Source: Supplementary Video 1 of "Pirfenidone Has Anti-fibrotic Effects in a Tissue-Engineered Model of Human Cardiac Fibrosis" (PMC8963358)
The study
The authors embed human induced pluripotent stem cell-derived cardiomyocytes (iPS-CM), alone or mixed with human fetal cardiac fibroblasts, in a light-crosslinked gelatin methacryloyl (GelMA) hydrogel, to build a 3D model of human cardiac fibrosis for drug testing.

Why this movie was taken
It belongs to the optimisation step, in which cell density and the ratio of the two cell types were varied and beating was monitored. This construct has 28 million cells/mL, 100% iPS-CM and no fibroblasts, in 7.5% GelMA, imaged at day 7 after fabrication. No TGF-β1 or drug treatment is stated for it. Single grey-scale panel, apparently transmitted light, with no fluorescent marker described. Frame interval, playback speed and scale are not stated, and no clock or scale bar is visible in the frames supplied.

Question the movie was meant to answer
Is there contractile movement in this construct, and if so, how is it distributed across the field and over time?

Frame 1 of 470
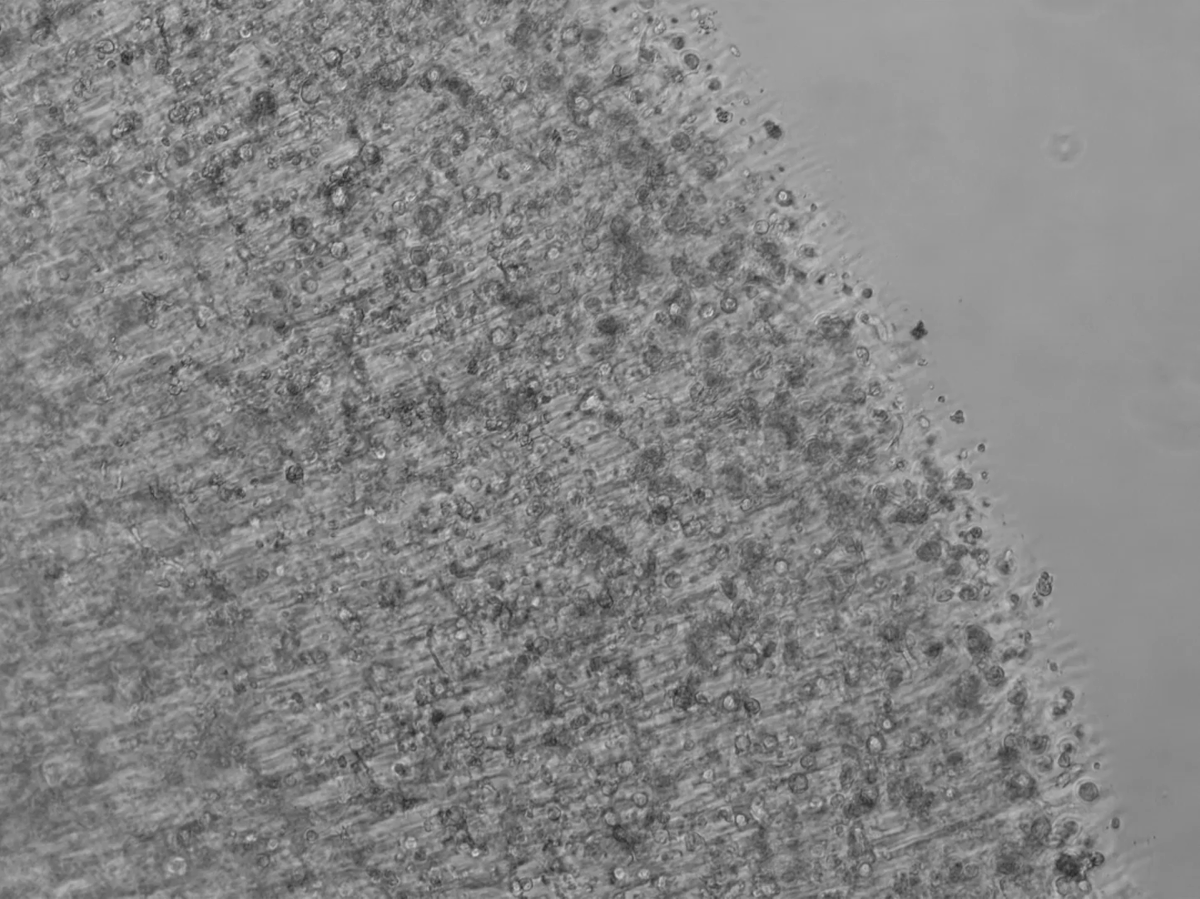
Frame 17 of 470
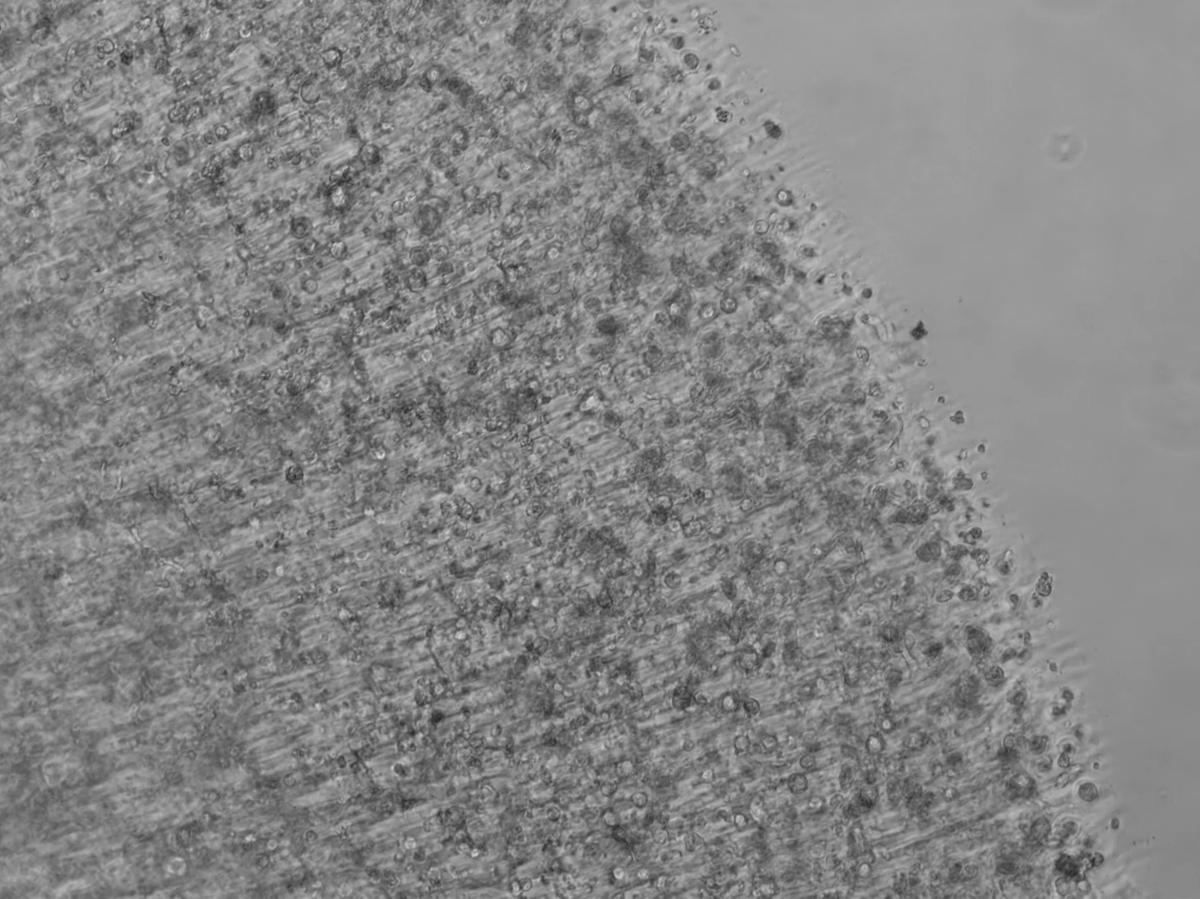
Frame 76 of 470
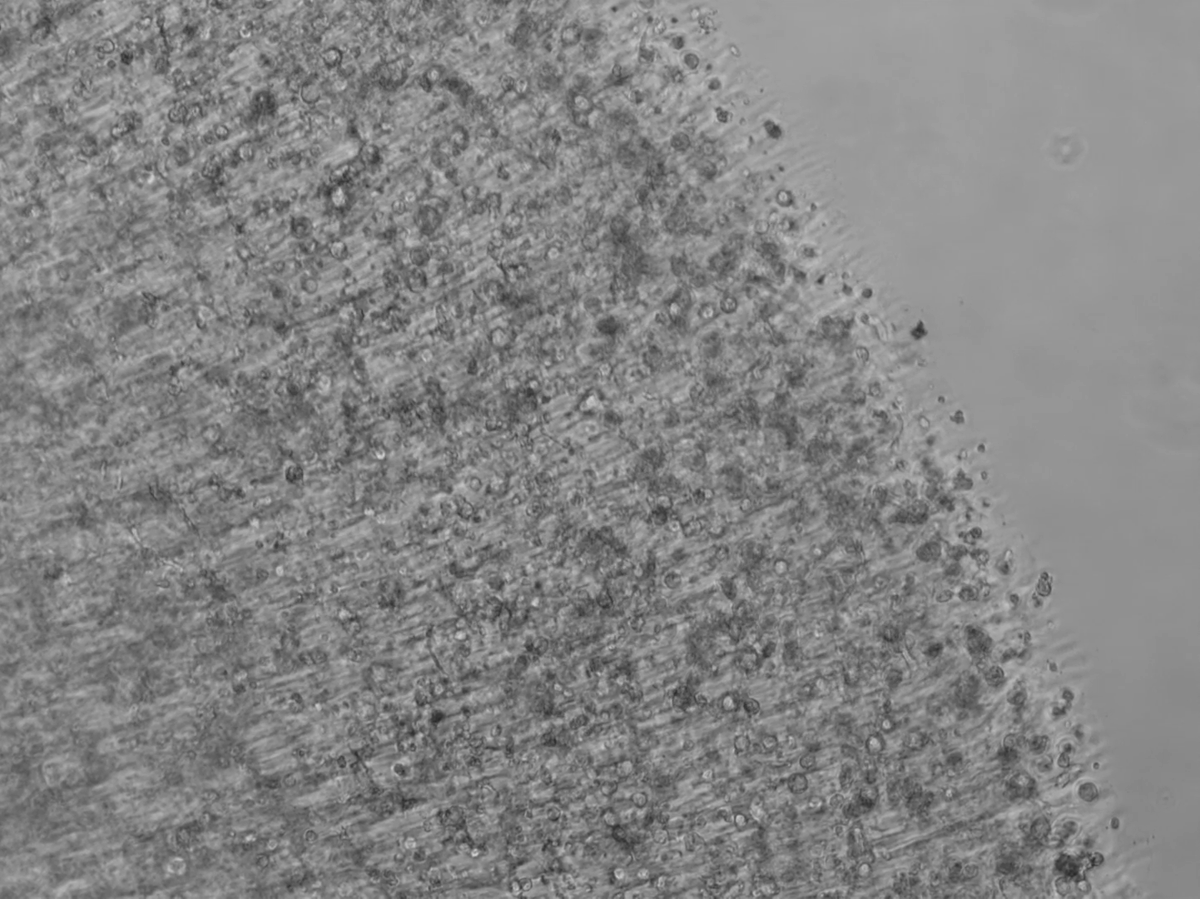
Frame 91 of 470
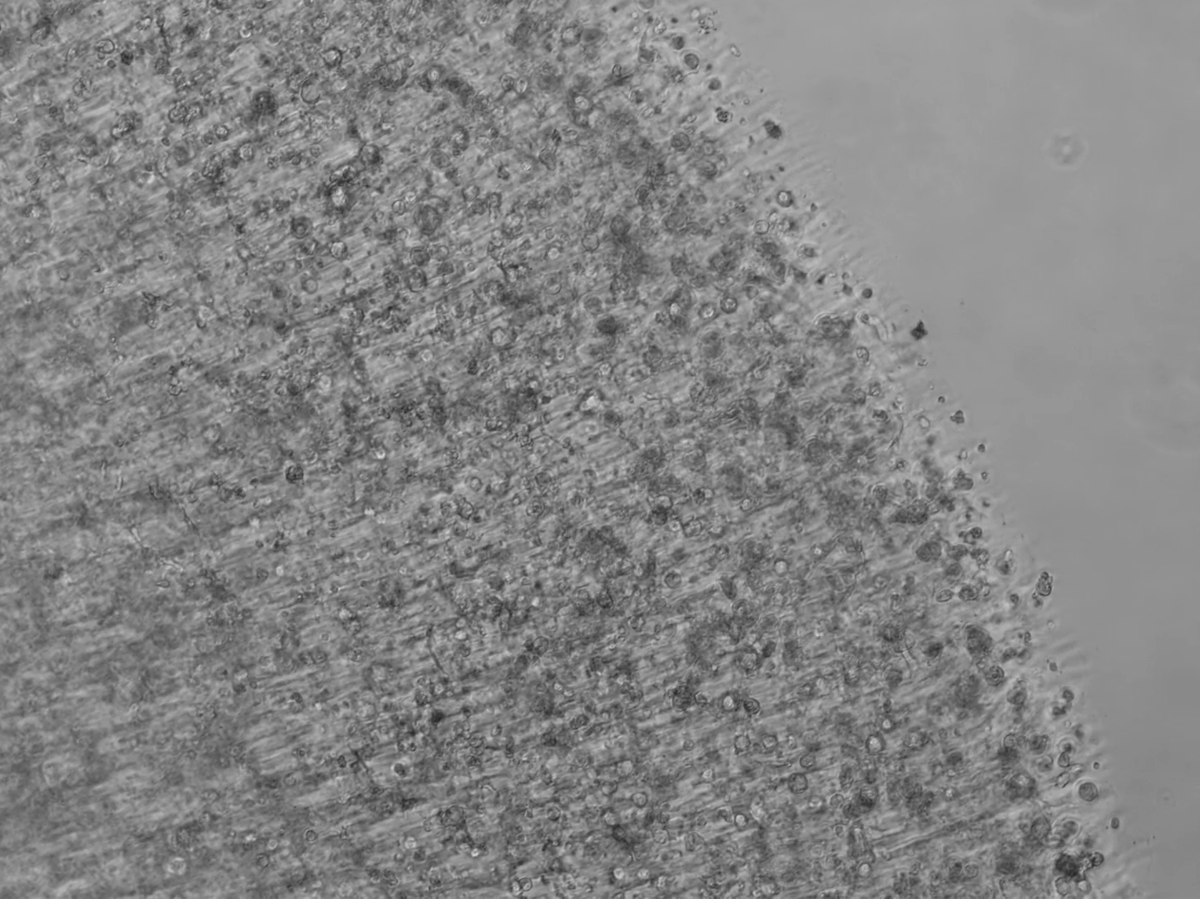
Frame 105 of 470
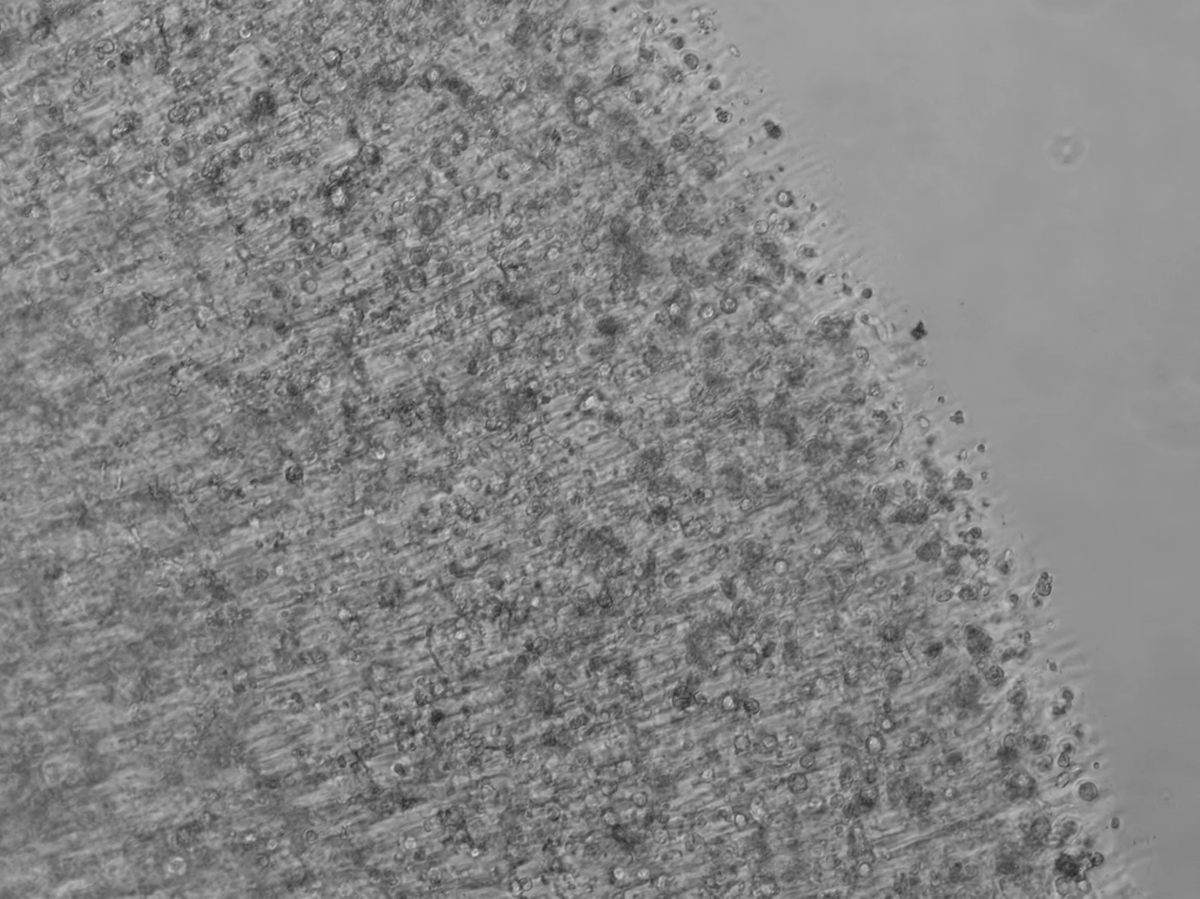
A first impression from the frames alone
Many cardiomyocyte patches beat without a common rhythm in a densely filled gel. Tracked in the notes: over eighty small sites shorten and recoil, about one-sixth to one-third are shortened at any moment, and no wave or pull of the whole border appears. The still sheets show the border and cell layout unchanged, so there is no lasting compaction. Established: well-coupled cardiomyocytes share beats through gap junctions. Inference: contact or junctions are missing over most of this fibroblast-free gel even though the contractile machinery works. The companion movie with 30% fibroblasts moves as one field, but it differs in age (day 6) and is one construct, so a fibroblast effect is suggested and not shown.

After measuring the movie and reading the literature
Fibroblast-free heart gel beats in unsynchronised patches
In one gel packed only with heart muscle cells, 16 of the 19 strongest moving spots beat steadily at intervals from 1.2 to 5.8 seconds with no field-wide rhythm, which the paper itself reports in words.

What is untested comes first: no calcium, pacing or junction staining exists for this gel, and there is one fibroblast-free movie. The cause of asynchrony is therefore inferred.

What is seen: heart muscle cells that are well joined share a beat, and in this field they do not. Of the 19 strongest moving sites, 16 twitch regularly at mean intervals of 1.2 to 5.8 s (assuming real-time 30 fps), and two sites about 29 px apart run at 3.0 and 4.2 s. Only 8 of 19 have six or more beats. One of 171 pairs correlates above 0.6, and 0 of 28 well-sampled pairs lock after correction. A looser search gives tens of sites, about 40 to 105 depending on settings, with 28 of 300 cell-free windows falsely passing. On average 31% of sites are shortened at once, fluctuating as chance predicts (p = 0.36).

The method detects synchrony: Videos 3 and 4 each have one frequency, and random windows correlate at 0.85-0.88.

Evidence against my reading: a marginal common-clock score at the sampling limit (0.133 vs 0.128), three of 28 pairs locked before correction, one distant pair with nearly equal rates, some close pairs that co-vary (4 of 12 at 20-30 px), and high raw block correlation (0.74) from a rigid 0.16 px gel tremor near 1.85 Hz of unknown origin. These leave field-wide asynchrony standing but argue against saying every patch is isolated.

Video 2, with 30% fibroblasts at lower density, is also unsynchronised, so fibroblasts alone are not sufficient.

The paper says this: Video 1's caption, Figure 1C and its caption, and the Discussion. Figures 2 and 4 add no beating or junction data. The nearest other paper, PMC5299411, found that pure mouse cardiomyocytes in fibrin formed no functional syncytium. What is left as new is only the per-site numbers.

One lead is not in the text I read: co-beating groups look larger in Video 2 (33 of 59 nearby pairs vs 5 of 135), but seed areas overlap, gels differ in several ways and passive stretching could explain it; I give it 15%.

Verdict: the observation is real; the interpretation is partly supported, since local coupling fits but missing junctions are untested; and the finding is the source paper's own message.

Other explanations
(1) One shared activation with differing delay or visibility: about 3%. Against: regular intervals of 1.2-5.8 s and 3.0 versus 4.2 s at 29 px. For: (594,394) and (601,677), 283 px apart, run at 2.3 and 2.2 s with locking 0.99 (p = 0.02 uncorrected; not significant over 28 pairs, and p = 0.21 in unregistered data); common clock marginal at the sampling limit. Conduction block of a shared pacemaker is not fully excluded in a 15.5 s record.
(2) Vibration, focus or compression: under 3% for the strong sites (same intervals with and without registration for 14 of the 16; (560,800) and (857,829) become contaminated by the shift in unregistered data). For weak sites false positives are material (28 of 300).
(3) Hidden beat elsewhere pulling the gel at 1.85 Hz: about 10%. The shift is nearly rigid over the gel (gain 0.77-1.15); a drifting debris object does not share it (r 0.01), which argues against whole-image shake but that object is a poor reference. None of the 16 regular sites beats at that rate.
(4) Absence of fibroblasts as the sole cause: cannot tell. Videos 1 and 3 match in density but differ in day (7 vs 6), one construct each.

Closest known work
PMC8963358 (source, opened): same construct and conclusion, qualitative; nothing new remains except numbers per site.
PMC5299411 (nearest other paper, opened, passages): pure mouse ES-derived cardiomyocytes in fibrin-based gel stayed rounded, formed no functional syncytium, could not propagate action potentials on pacing and made no measurable force; fibroblasts or conditioned medium improved function or spreading. Differs: mouse, fibrin, pacing readout. Left as new: only numbers for independent rates in human cells in GelMA, a new example of the same thing.
PMC3123623 (opened, passages): two separated cardiomyocytes beat independently until a fibroblast bridged them; on-chip pairs, not 3D.
PMC10298477 and PMC12004430 (opened, passages): nothing closer. PMC7284308 (abstract only): fibroblast-cardiomyocyte connexin coupling and maturation.

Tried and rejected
Coarse block flow alone is dominated by tiny shared shifts. Correlating sites with the shared shift was uninformative because it had been regressed out; the analysis was repeated without that regression. Far pairs with |r| up to 0.89 are not taken as coupling: slow sites with 3-4 beats match by chance, and about 3% of pairs exceed 0.6 at both 150-300 and 300-1200 px. The full site finder failed on Video 3 with a memory error, so random windows were used; periods for Video 4 there are multiples, so a check is used. The earlier statement that no pair or clock exceeded chance was too strong and is corrected above. Only 8 of 150 random windows in Video 2 were periodic, so that control depends on where one looks.

